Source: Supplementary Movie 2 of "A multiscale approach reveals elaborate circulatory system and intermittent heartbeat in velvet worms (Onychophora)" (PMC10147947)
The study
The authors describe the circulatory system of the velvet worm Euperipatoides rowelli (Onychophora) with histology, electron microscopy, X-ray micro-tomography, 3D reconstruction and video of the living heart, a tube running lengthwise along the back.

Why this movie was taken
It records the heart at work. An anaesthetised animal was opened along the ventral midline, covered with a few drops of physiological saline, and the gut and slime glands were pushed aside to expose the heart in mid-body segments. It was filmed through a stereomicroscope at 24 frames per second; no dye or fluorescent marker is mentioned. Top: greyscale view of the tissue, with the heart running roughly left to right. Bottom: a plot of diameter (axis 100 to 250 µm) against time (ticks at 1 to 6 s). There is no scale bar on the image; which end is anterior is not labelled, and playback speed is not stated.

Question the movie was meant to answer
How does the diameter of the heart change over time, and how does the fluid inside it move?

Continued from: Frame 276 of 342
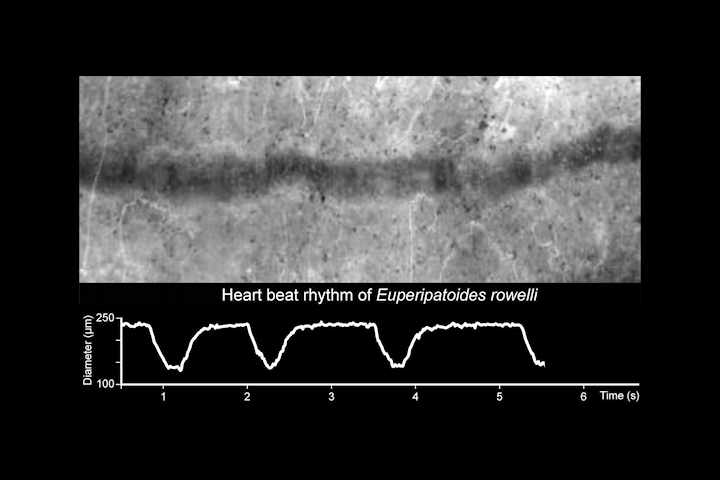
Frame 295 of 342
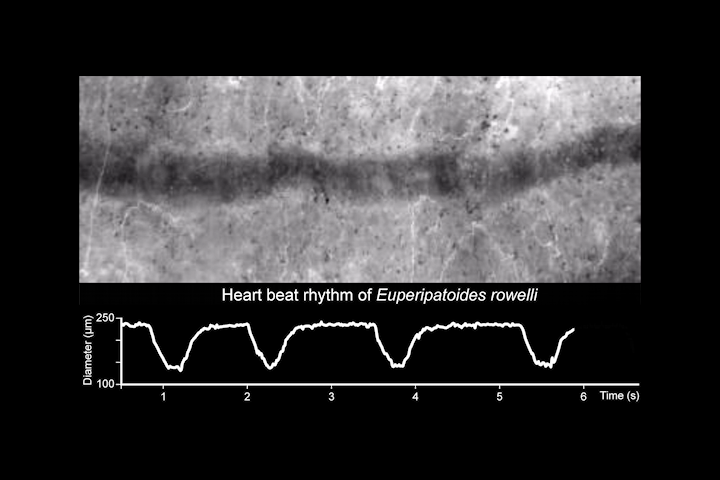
The heart has reached the minimum of its fourth systole, held it and begun to refill. The plot holds near 140-145 µm until about 5.62 s and then climbs to roughly 223 µm by 5.88 s; the tissue follows about eight frames later, narrowest for roughly ten frames and now reopened to about 195 µm. Expansion on the plot is fast to about 205 µm and then slows to around a third of that rate, closely matching the earlier refills. The tracheal arches, drawn farthest in at the minimum, ease back outward as the exposed segments widen together, again fitting recoil of a loaded suspension.

Averaged along the exposed heart, this minimum is no shallower than in the second and third beats, so my hint that contraction is weakening loses its support. Onset to reopening took about 0.36 s on the plot. After intervals of 1.2, 1.5 and 1.7 s this time was about 0.3, 0.35 and 0.36 s, and along the whole exposed heart the three differ by little more than 0.02 s, so any effect of rest on how long the muscle stays active is small.

No free cell can be followed in the lumen during this fast phase.

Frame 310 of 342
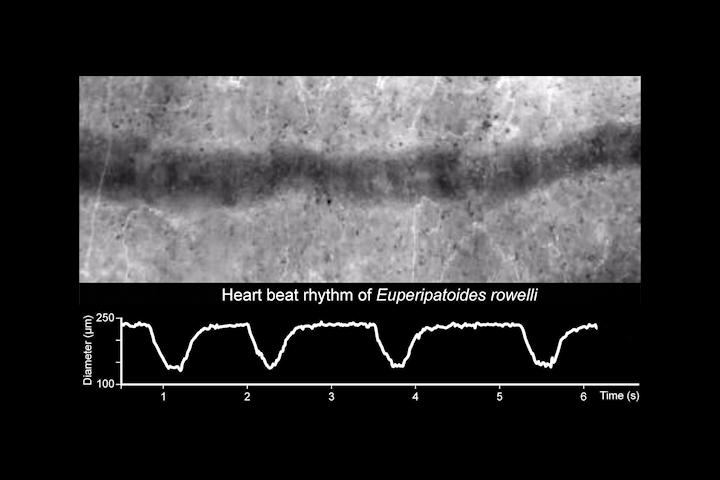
The heart has completed its fourth refill and entered diastole, with the wall muscle relaxed and no fifth beat yet. The tube widens from about 223 to 230 µm by roughly 6.05 s on the plot clock, then barely changes to 6.16 s; if it stays round, about 95% of its resting cross-section is back.

This took about 0.4 s from the start of reopening, close to the earlier beats. Refilling has stayed nearly constant while the intervals between beats stretched from 1.2 to 1.7 s, so the slowing lies almost entirely in the wait before firing. That keeps passive recoil as the likely driver of refilling, and pacemaker or nerve timing as the likely source of irregularity.

The tracheal arches return to their resting place as tissue tension eases. Inside the lumen a pale particle, probably a haemocyte, runs toward the straight end, fast at first and slowing as the wall stops widening. Cells have now moved this way after all four refills, so flow along the tube in this direction is a regular part of filling.

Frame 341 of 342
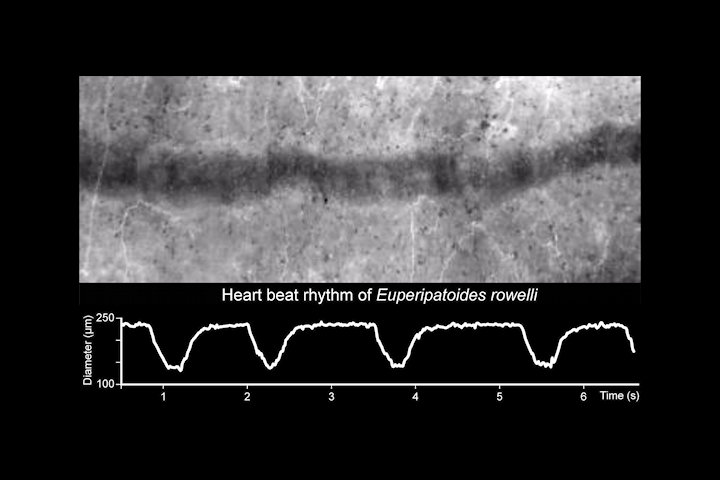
The heart has ended a short diastole and begun a fifth systole, so the slowing across earlier beats was not a lasting trend. The tube creeps from 230 to about 235 µm by roughly 6.2 s on the plot clock and stays there until the wall muscle fires near 6.5 s. The plotted line ends at about 175 µm at 6.6 s, a few frames before this one, and the pictured heart has narrowed to about 200 µm; if it stays round, over a quarter of its cross-section has gone.

This interval was about 1.25 s, after 1.2, 1.5 and 1.7 s, averaging near 42 beats per minute. Deepening anaesthesia or a failing preparation therefore looks less likely than an irregular pacemaker or nervous input. The same full width again preceded firing after a different wait, which argues further against a simple stretch trigger.

The pale cell in the lumen slows almost to rest but does not turn back before the wall fires. As after the first beat, a short pause thus ends about when forward flow runs out, whereas the two longer pauses let the column stop and slip backward. Waiting longer therefore gains no diameter and may lose a little forward transport.

The exposed segments narrow broadly together and draw the arched trachea inward, reloading the surrounding tissue. The beat's minimum is not reached.

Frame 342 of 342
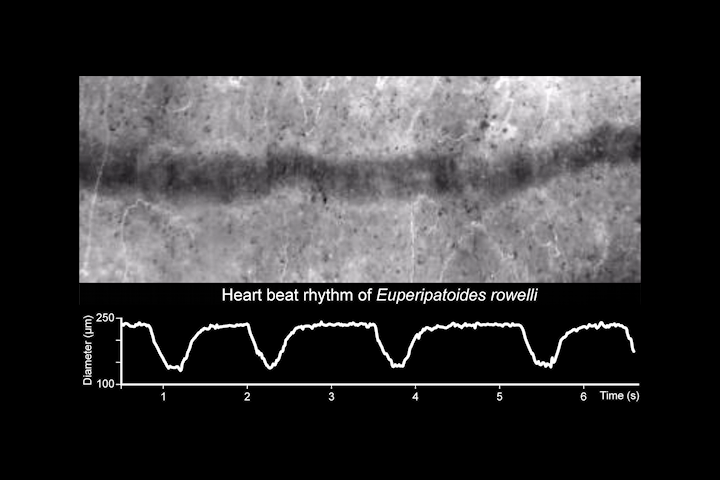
The heart is part-way through its fifth systole and still narrowing: even over this single frame the wall closes in by a few micrometres and the arched trachea moves slightly closer. The plotted line has already ended near 175 µm; the pictured heart is near 195 µm. The recording stops before this beat's minimum, so it cannot show whether the shorter rest altered contraction depth or hold.

Across the four complete beats, the wall muscle narrowed the tube from about 235 to 135-142 µm, and refilling took a similar time, while the wait before firing varied most. That suits a consistent muscle and elastic suspension driven by an irregular pacemaker or nervous input, although no electrical activity was recorded. Absolute rates rely on the plot clock. The exposed segments acted nearly together, but a fast wave is not excluded.

Haemolymph moved mainly one way: cells ran toward the straight end after every refill, and the one cell followed through a contraction was swept there too, with only a slow slip back in long pauses. The ostia remain unseen, and which end is anterior is not labelled.

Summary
The velvet worm's heart is a muscular tube along the back. Its wall muscle contracts to drive haemolymph along the tube, which then reopens, probably pulled partly by stretched surrounding tissue. In onychophorans generally, paired ostia admit haemolymph from the pericardial sinus; they are not visible here.

On the plot clock, the heart rests near 235 µm and fires at about 0.8, 2.0, 3.5, 5.25 and 6.5 s. In each of the four complete beats, the wall narrows within roughly 0.2-0.25 s to about 135-142 µm, quickly at first and then more slowly. If the tube stays round, about one-third of its resting cross-section remains. Refilling to near-plateau takes 0.35-0.4 s, followed by a wait of variable length. Exposed segments narrow and widen within about 0.05 s of each other, while tissue and threads on both sides, probably tracheae, move inward and outward with them. The fifth systole is cut off before its minimum.

Faint pale cells in the lumen, probably haemocytes, show the flow. Contraction swept one cell toward the straight end of the exposed heart, refilling carried cells the same way, and in long pauses the column stopped and slipped slowly back.

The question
The movie answers this largely. Diameter is clear: the heart cycles between about 235 and 135-142 µm, with abrupt contraction, tapering refilling and a diastole of variable length. Intervals of about 1.2, 1.5, 1.7 and 1.25 s average near 42 beats per minute. However, the plot advances about 55 frames per plotted second, against filming at 24, and no frame is repeated. If frames are shown as filmed, the true rate is nearer 18, so absolute times are uncertain. The drawn line also gains on the picture, from one frame ahead in the first beat to about eight in the fourth.

Fluid movement is answered in part. In the first systole (frames 24-29) a cell travelled about two heart widths toward the straight end. Cells ran the same way after all four refills (for example frames 116-150), then slowed. In the longest pause (frames 210-268) they stopped and returned about half a heart width; at two onsets, cells jumped briefly that way too. Net transport is therefore toward the straight end, probably the head, though anterior is not labelled. Direction during systole rests on one cell, and flow through ostia is not seen.

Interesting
1. The wait before firing varies, while resting width and refill time barely change. Another recording from this study shows contractions at uneven intervals in a dorsal body wall cut off from brain and ventral nerve cords, so an irregular pacemaker within the heart or its own nerves is the likelier cause. Confidence is moderate, with only four intervals here. Record electrically while stretching the isolated heart.

2. Haemolymph runs toward the same end during contraction and refilling, and reverses only after about 0.75 s of diastole. Viscosity should stop such a narrow column at once, so a pressure difference, perhaps from segments still filling beyond view, probably sustains the flow. Confidence in the flow after refilling is high, in its cause low. Track tracer beads along the whole heart together with ostial opening.

3. Tissue beside the heart moves with its wall, and refilling slows as the tube approaches resting width. Contraction may load elastic tissue that reopens the heart. In insects and other arthropods, cutting the alary muscles that suspend the heart can collapse it (PMC10822924). Coupling is well supported; recoil as the driver is only moderately so. Cut the suspension, or block muscle activity and release a compressed heart, then measure reopening.

